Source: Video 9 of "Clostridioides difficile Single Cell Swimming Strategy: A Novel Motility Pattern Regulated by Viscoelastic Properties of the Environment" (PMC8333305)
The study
The authors film live C. difficile, a rod-shaped anaerobic gut bacterium with flagella around the cell, in media with different amounts of the long polymer polyvinylpyrrolidone (PVP) or mucin, and measure how single cells move.

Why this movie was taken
The other films used a drop sealed under a cover slip, a thin space where nearby glass surfaces might affect swimming. Here bacteria in PVP are filmed on a cavity slide. Strain (probably 630 Δerm), PVP concentration and objective (probably 10x phase contrast) are not stated for this movie. Single grey-scale panel, no fluorescent marker; the paper's other 10x movies are inverted grey-scale. Top-right clock runs 0.000 to about 59.7, apparently seconds; only about a quarter of the frames are distinct. Scale bar 20 µm.

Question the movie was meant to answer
How do the bacteria move in PVP in a cavity slide, and does the slide type make a difference?

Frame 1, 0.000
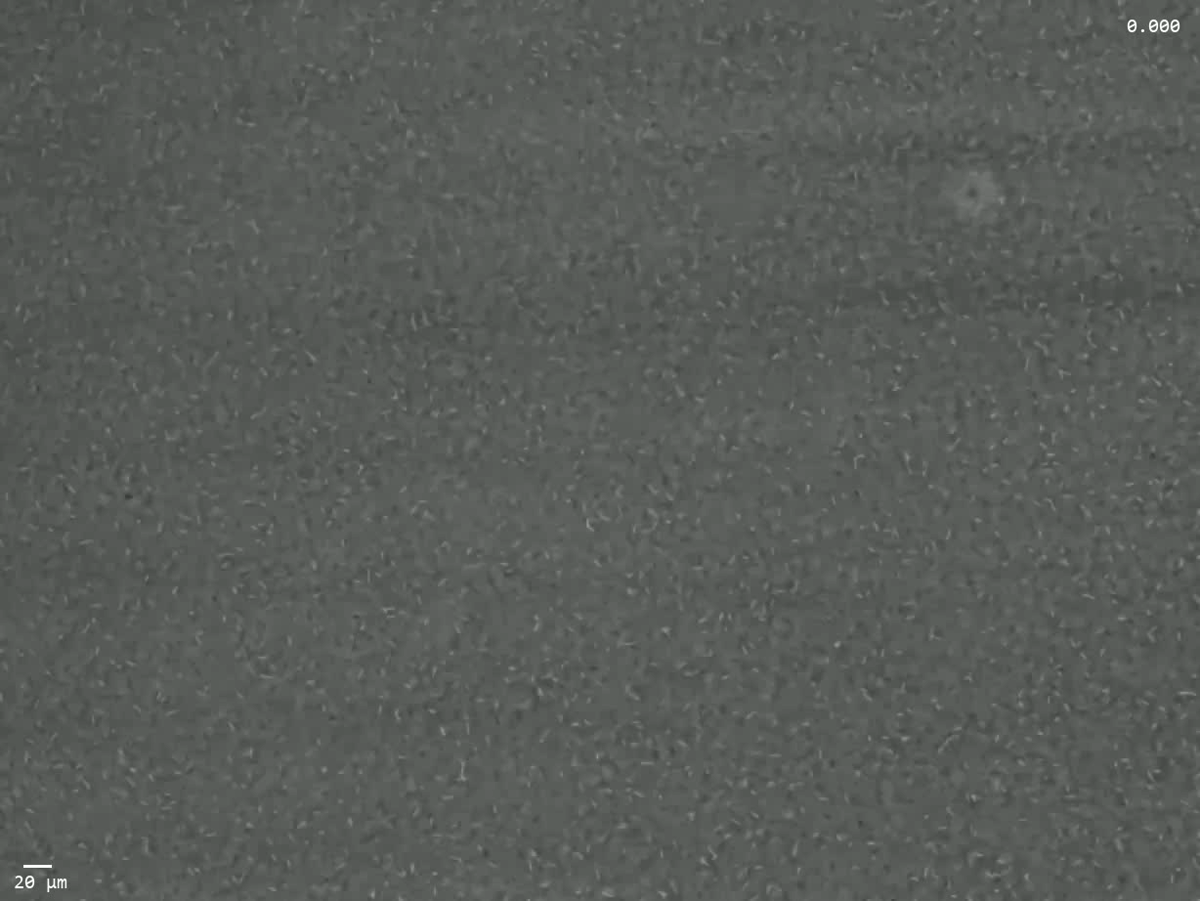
The system is a crowd of *Clostridioides difficile* cells, rod-shaped anaerobes that swim with flagella spread over the cell body. In peritrichous bacteria generally, rotary motors turn these helical filaments, which gather into a bundle that pushes the rod forward; at this scale there is no coasting, so a cell stops almost as soon as thrust stops. PVP, a long polymer, thickens the medium and stands in loosely for gut mucus. It raises drag, but it may also help the flagella grip the fluid or steady the cell body. The cavity slide gives the cells a deeper pool, testing whether their movement in PVP depends on nearby glass, which can slow, trap or curve swimmers.

At the start, the population is dense and dispersed through the polymer. Thin rods, mostly several micrometres long, point in all directions, with no large clumps or shared alignment to suggest collective motion or flow. Sharp rods lie among fainter or darker, blurred ones, probably cells above or below the focal plane, as expected in a deep chamber. A few longer or bent forms could be dividing pairs, or cells that merely overlap. One still frame cannot show which cells are swimming; displacement along the rod axis in later frames would separate propulsion from Brownian jiggling or drift.

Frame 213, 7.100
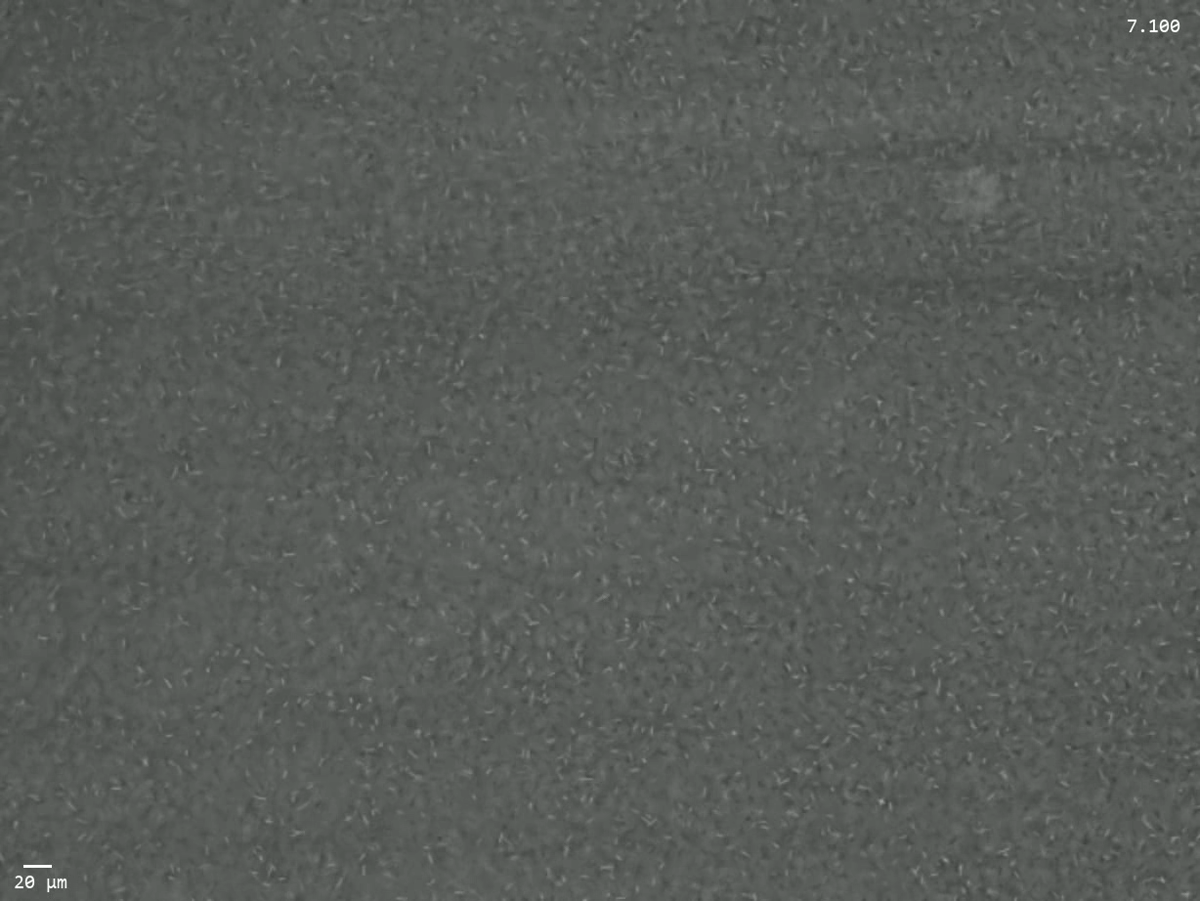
The cells are swimming independently, each mainly along its own long axis, while the population as a whole stays dispersed. Many sharp rods can be followed for a second or more. Over 0.8 s they shift by about 3.6 µm along the body but only 1.3 µm across it, and those that move typically make about 4 µm/s, the fastest tenth 8 µm/s or more. Brownian motion should shift a rod this size by only about a micrometre per second, less in thickened medium, so flagellar thrust is the likely cause. The field shows almost no shared drift until the last half second, which argues against flow.

Some cells run on in one direction, but roughly four in ten of the moving cells that stay in view beyond 2 s turn back along their path, after segments of about 5 µm. About one in eight stays within 2 µm, so swimmers share the layer with slow, held or non-motile cells. Only sharp cells can be followed, which may favour slow ones. Orientations stay mixed, without clusters, lanes or swirls. Rods look more numerous after the opening, but this is probably video compression rather than recruitment.

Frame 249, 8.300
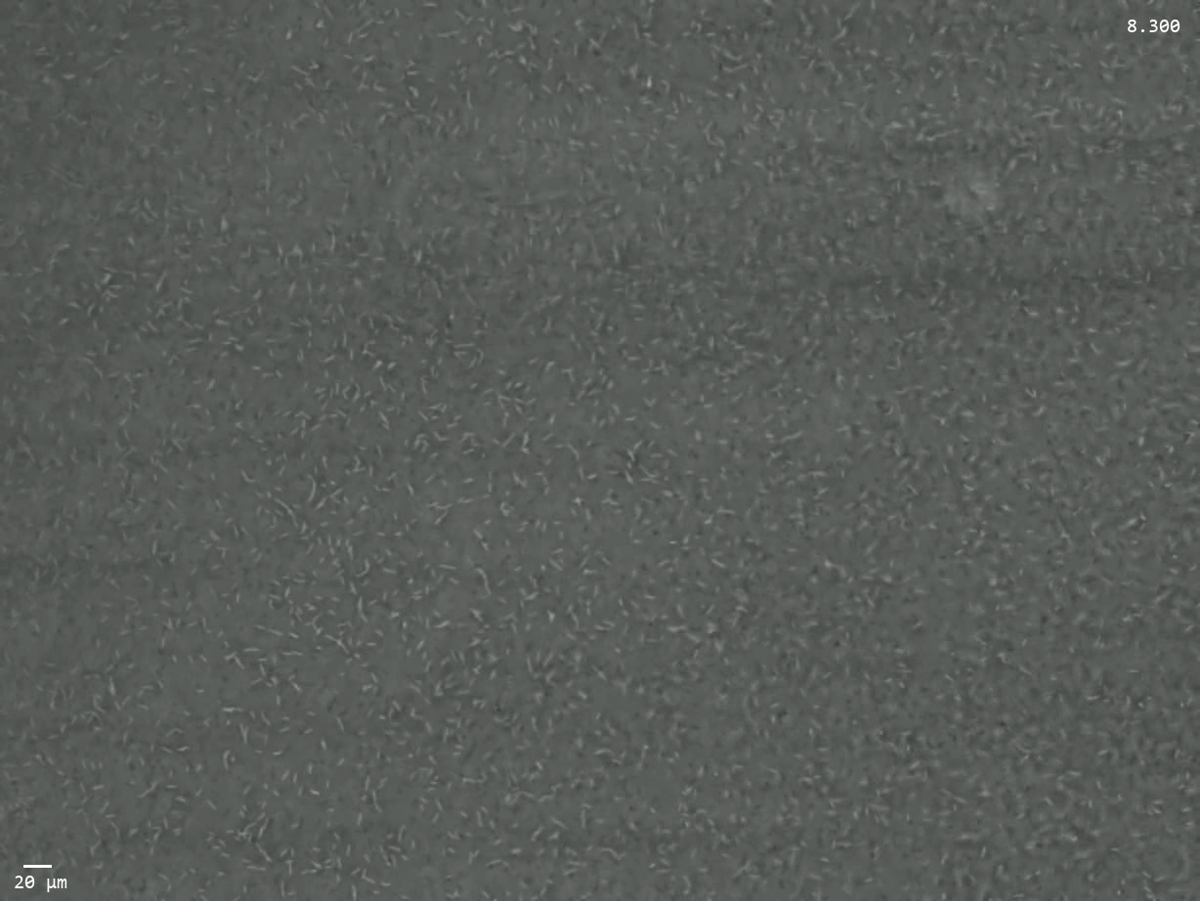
The cells remain dispersed and randomly oriented, but a different layer of the population comes into view. Over roughly the last half second, longer, gently curved rods become distinct on the side where cells were faint, while those on the opposite side soften. Growth cannot explain this, since clostridia take tens of minutes or more to elongate and divide. A focus shift through a tilted or deep layer is more likely, with video compression perhaps adding to it. The longer forms are probably cells lying flatter in the focal plane, or undivided pairs.

Some of the turnover over this second is therefore focus rather than propulsion. The whole pattern also begins to slide by about 1 µm/s, as it would if the sample moved slightly while the focus changed; that is slower than the cells' own swimming. One unusually long, thin form, perhaps a filament or chain, holds its position for about half a second while the short rods around it change, then fades, which fits the absence of strong local flow.

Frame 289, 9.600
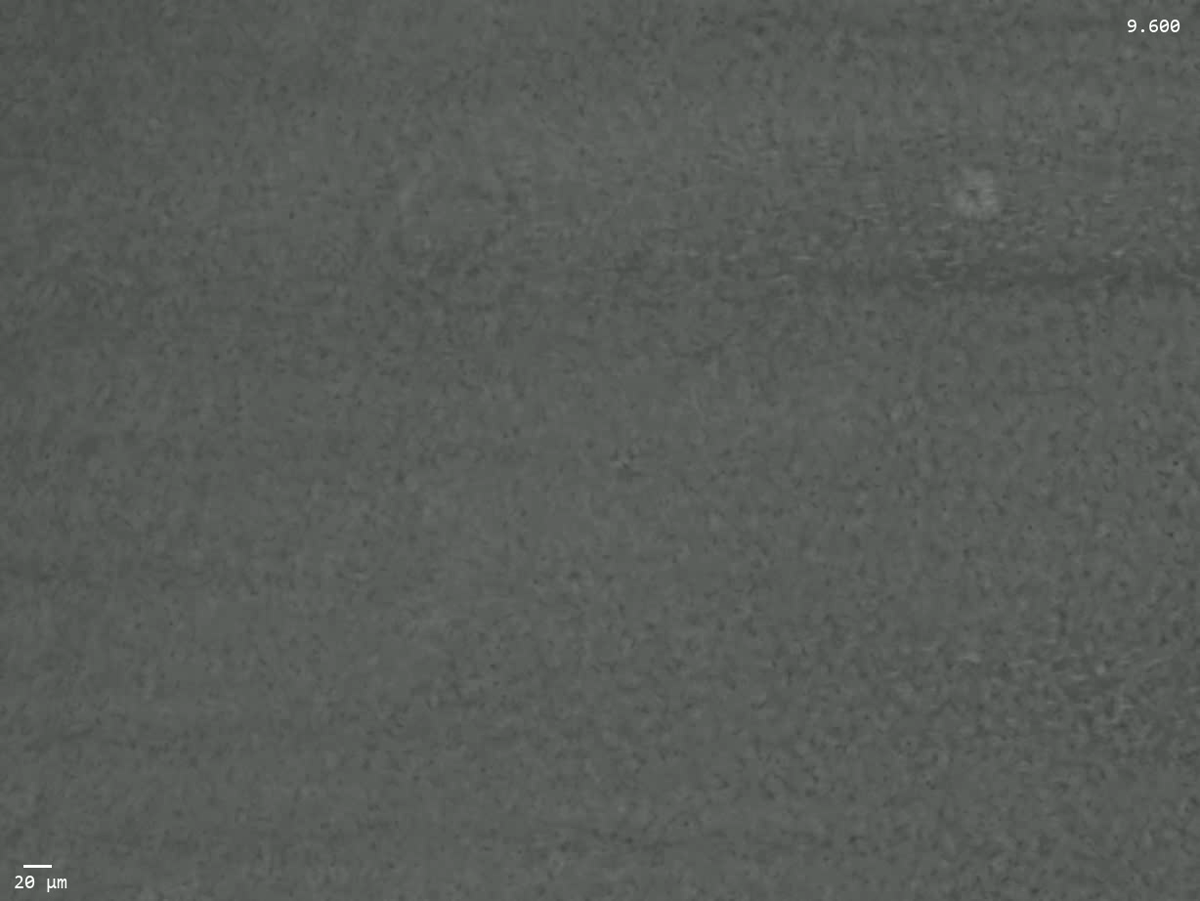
The cells have not left or lost motility; the focal plane has most likely passed out of the layer they occupy. The zone of crisp rods crosses some 600 µm of the field in about 0.6 s, far faster than the tens of micrometres per second typical of flagellated swimmers. Behind it, rods soften to faint specks, until almost none is sharp anywhere. Orientations stay mixed as the zone passes, so this is not a directed migration front.

This supports a focus sweep through a tilted layer, and corrects the first note: the visible cells may be concentrated in a sheet rather than spread evenly through the depth, since no new sharp cells replace them. Such a sheet could form by settling or by swimmers gathering at an interface, as in other motile bacteria. If so, even a cavity slide may not keep these cells away from surfaces.

The sheet is not simply made of stuck cells. While they are sharp, rods that can be followed move a little over 2 µm in 0.4 s, more than twice as far along the body axis as across it, so many are probably swimming within the layer.

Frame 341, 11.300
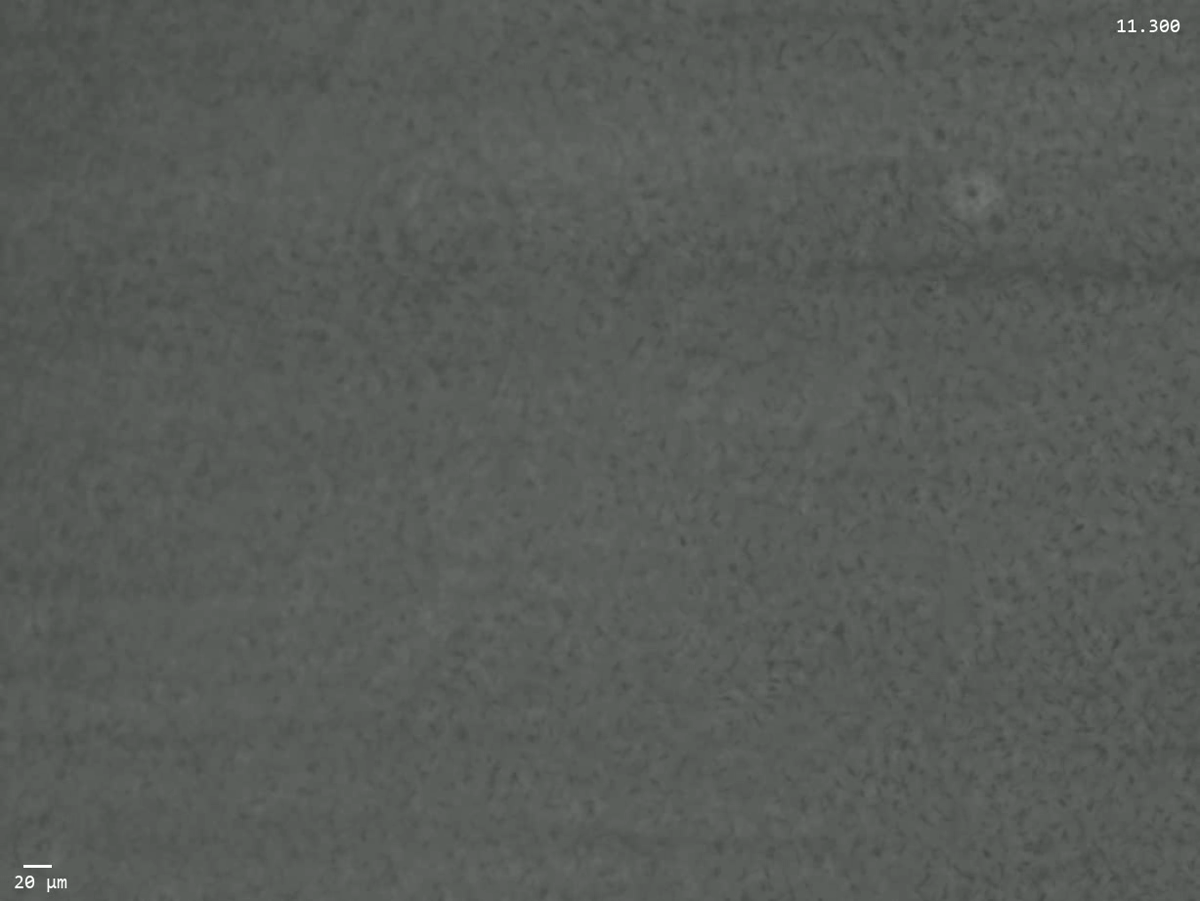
The cells are still present, now probably seen from the other side of focus, so the near-empty view a moment ago did not mean that the population had gone. The last elongated bright forms fade within about half a second. Over the next second, short, dark rods and dots become distinct, mainly on the side where the crisp zone had last been, while the opposite side stays faint; by the end they are softening again. In phase contrast a cell can switch between bright and dark as it passes through focus, and the contrast here weakens rather than recovers. A slow focus drift through and beyond a tilted layer therefore fits better than cells arriving. The dark dots could be rods tilted toward end-on or slightly out of focus; video compression rebuilding faint detail may add to the effect.

No second population of sharp bright rods appears at the new depth, so this is compatible with the single-sheet idea and does not require cells at several depths. The rods are too faint to follow individually, so propulsion and any influence of the glass cannot be judged here.

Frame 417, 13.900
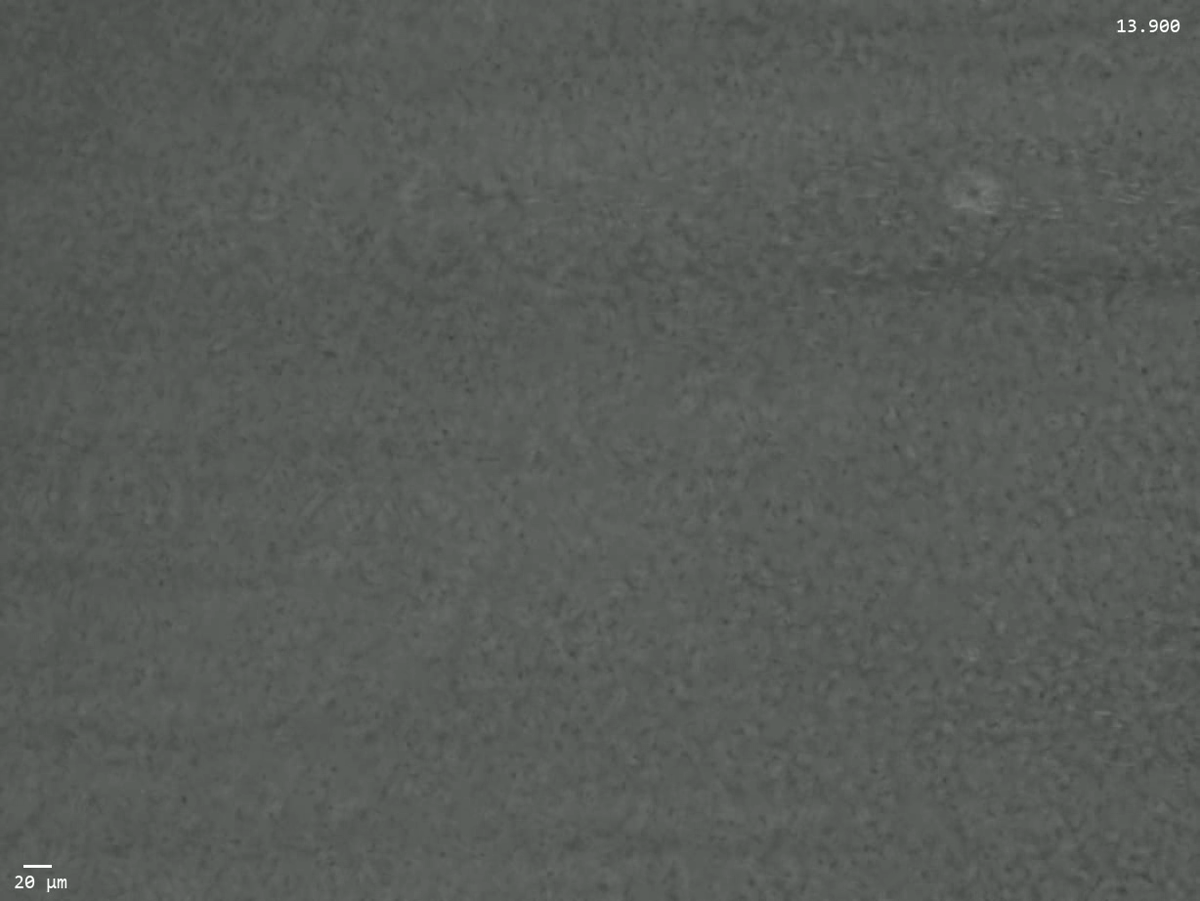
The population still fills the medium, but focus or image detail probably dips and recovers, briefly hiding the cells. The short rods and dots soften over about the first second until few remain distinct. They then return within another second, first on the side where they were last clearest and later, more faintly, across much of the rest. Swimming alone is unlikely to empty and refill so broad an area this quickly, with no cells seen streaming in. Focus passing between depths explains it better, though compression could exaggerate both phases.

At the end, some cells appear as short, bright streaks in two patches, nearly all sharing one orientation, unlike the mixed orientations before. They appear within about half a second alongside unaligned dark dots, so this is not convincing collective alignment. Local flow or a small movement of the sample could smear cells this way, but so could compression. The bright contrast may also mean cells lie on the other side of focus. Individual propulsion and the effect of the slide remain unresolved.

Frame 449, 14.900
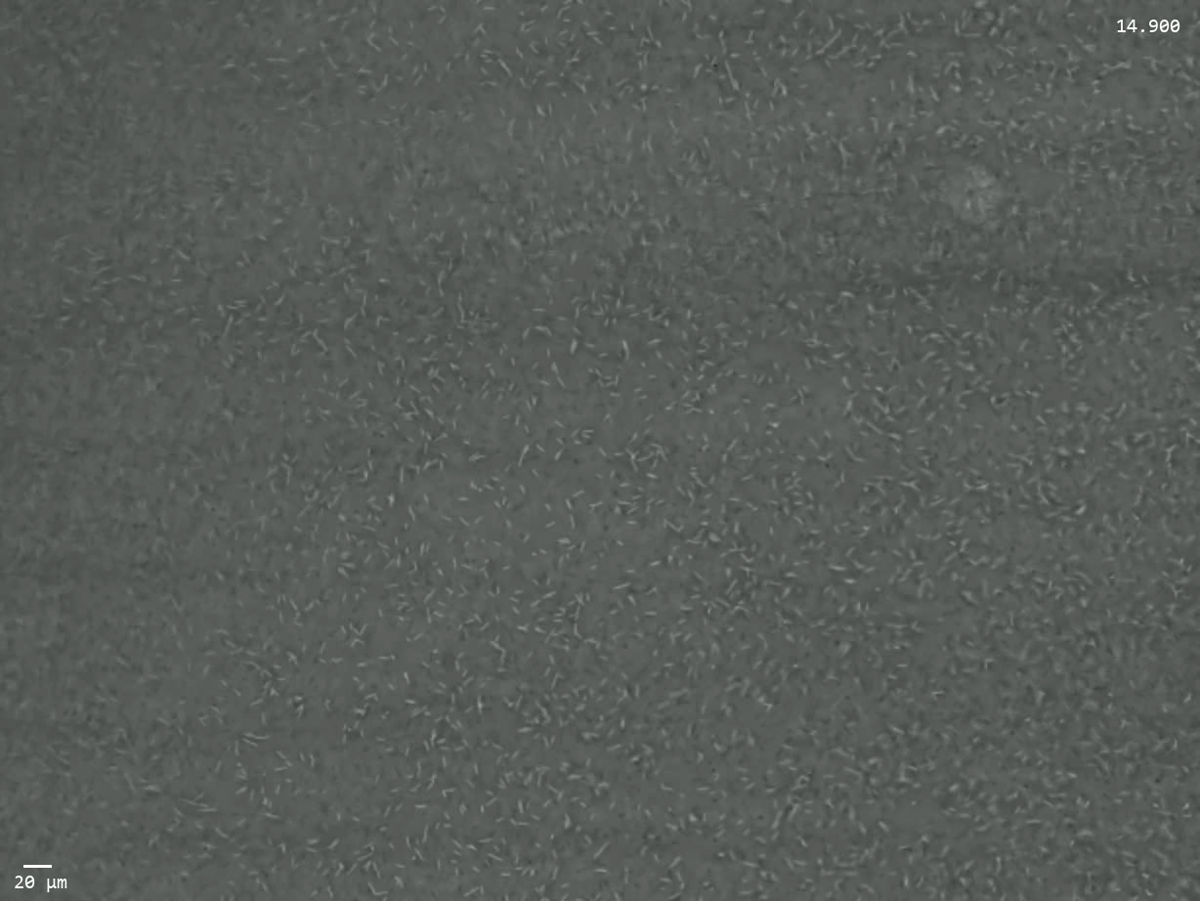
The cells are coming back into focus where they already were, rather than swimming in. Dark, soft dots give way to bright rods, beginning on the side where the cells were clearest and spreading across most of the field in under a second. That is hundreds of micrometres per second, too fast for a swimming front, and the first-sharpened cells soften slightly by the end. A tilted layer crossing focus fits best, with dark and bright contrast marking its two sides. This supports the sheet idea, though it does not exclude other depths.

The rods point in all directions, so the earlier aligned streaks were not collective alignment.

The flat-lying cells are moving. Rods that stay sharp shift by about 2 µm in 0.4 s, more than twice as far along the body axis as across it, as expected of swimmers confined near a plane rather than cells stuck to glass. Small groups that seem to hold still for a few tenths of a second are hard to interpret, because the compression refreshes its detail about every 0.4 s and can hold a pattern until then.

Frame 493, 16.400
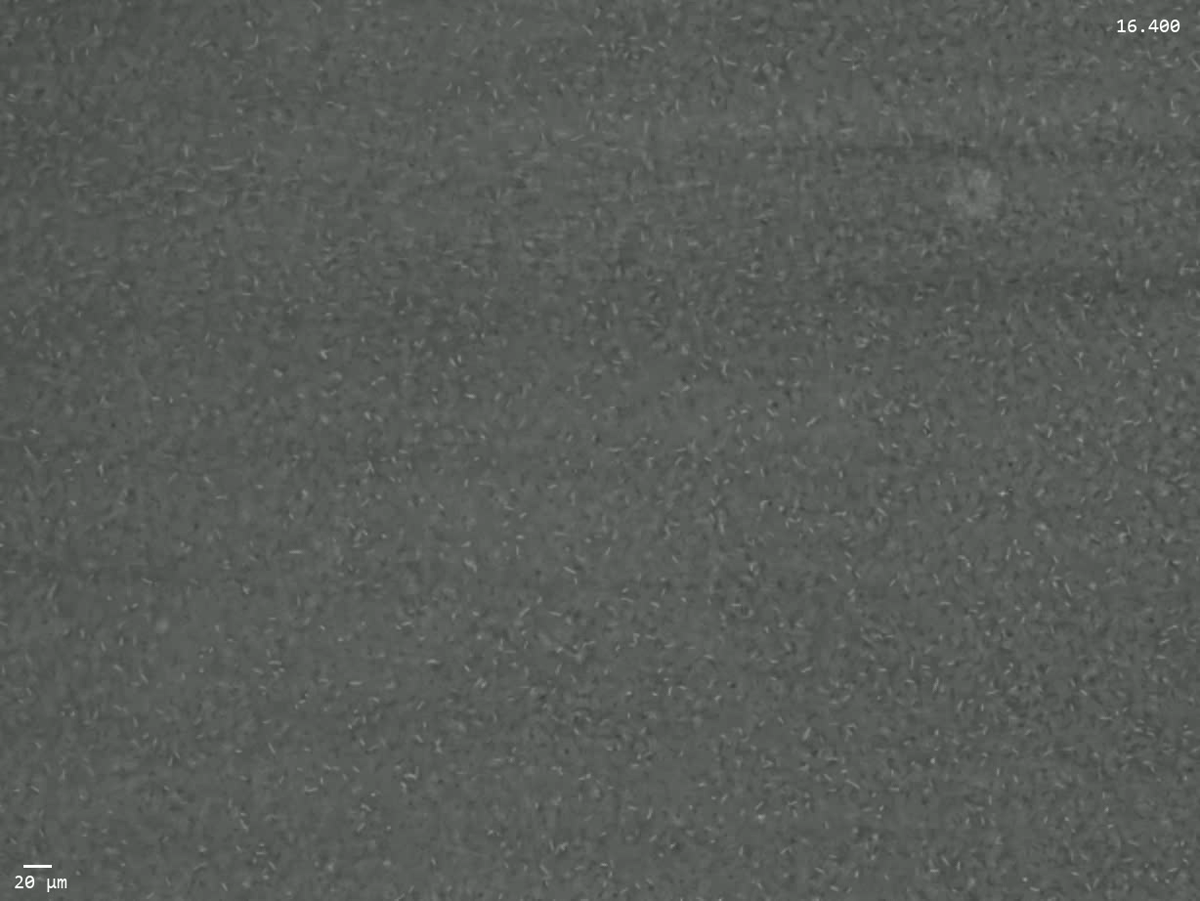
The cells now look spread through the depth of the medium, with the focal plane probably leaving a layer of flat-lying cells and entering a more mixed population. The long, curved rods fade first on the side where they were sharpest, within about 0.3 s, while similar rods briefly sharpen on the opposite side before softening too. Over the next second, short bright rods and dark dots become distinct across nearly the whole field.

Cells in the bulk can point up or down and look foreshortened, whereas cells near a surface or interface tend to lie flat; that could explain the shorter forms, since cells cannot shrink this fast, though defocus could also shorten them. The side-by-side bright and dark cells suggest several depths, which weakens the single-sheet idea.

Before they fade, rods in the flat layer move about 2.3 µm in 0.4 s, mainly along the body axis, so those cells swim too. The whole field also slides by a little under 1 µm/s, probably a sample shift accompanying the refocus and too slow to account for that motion.

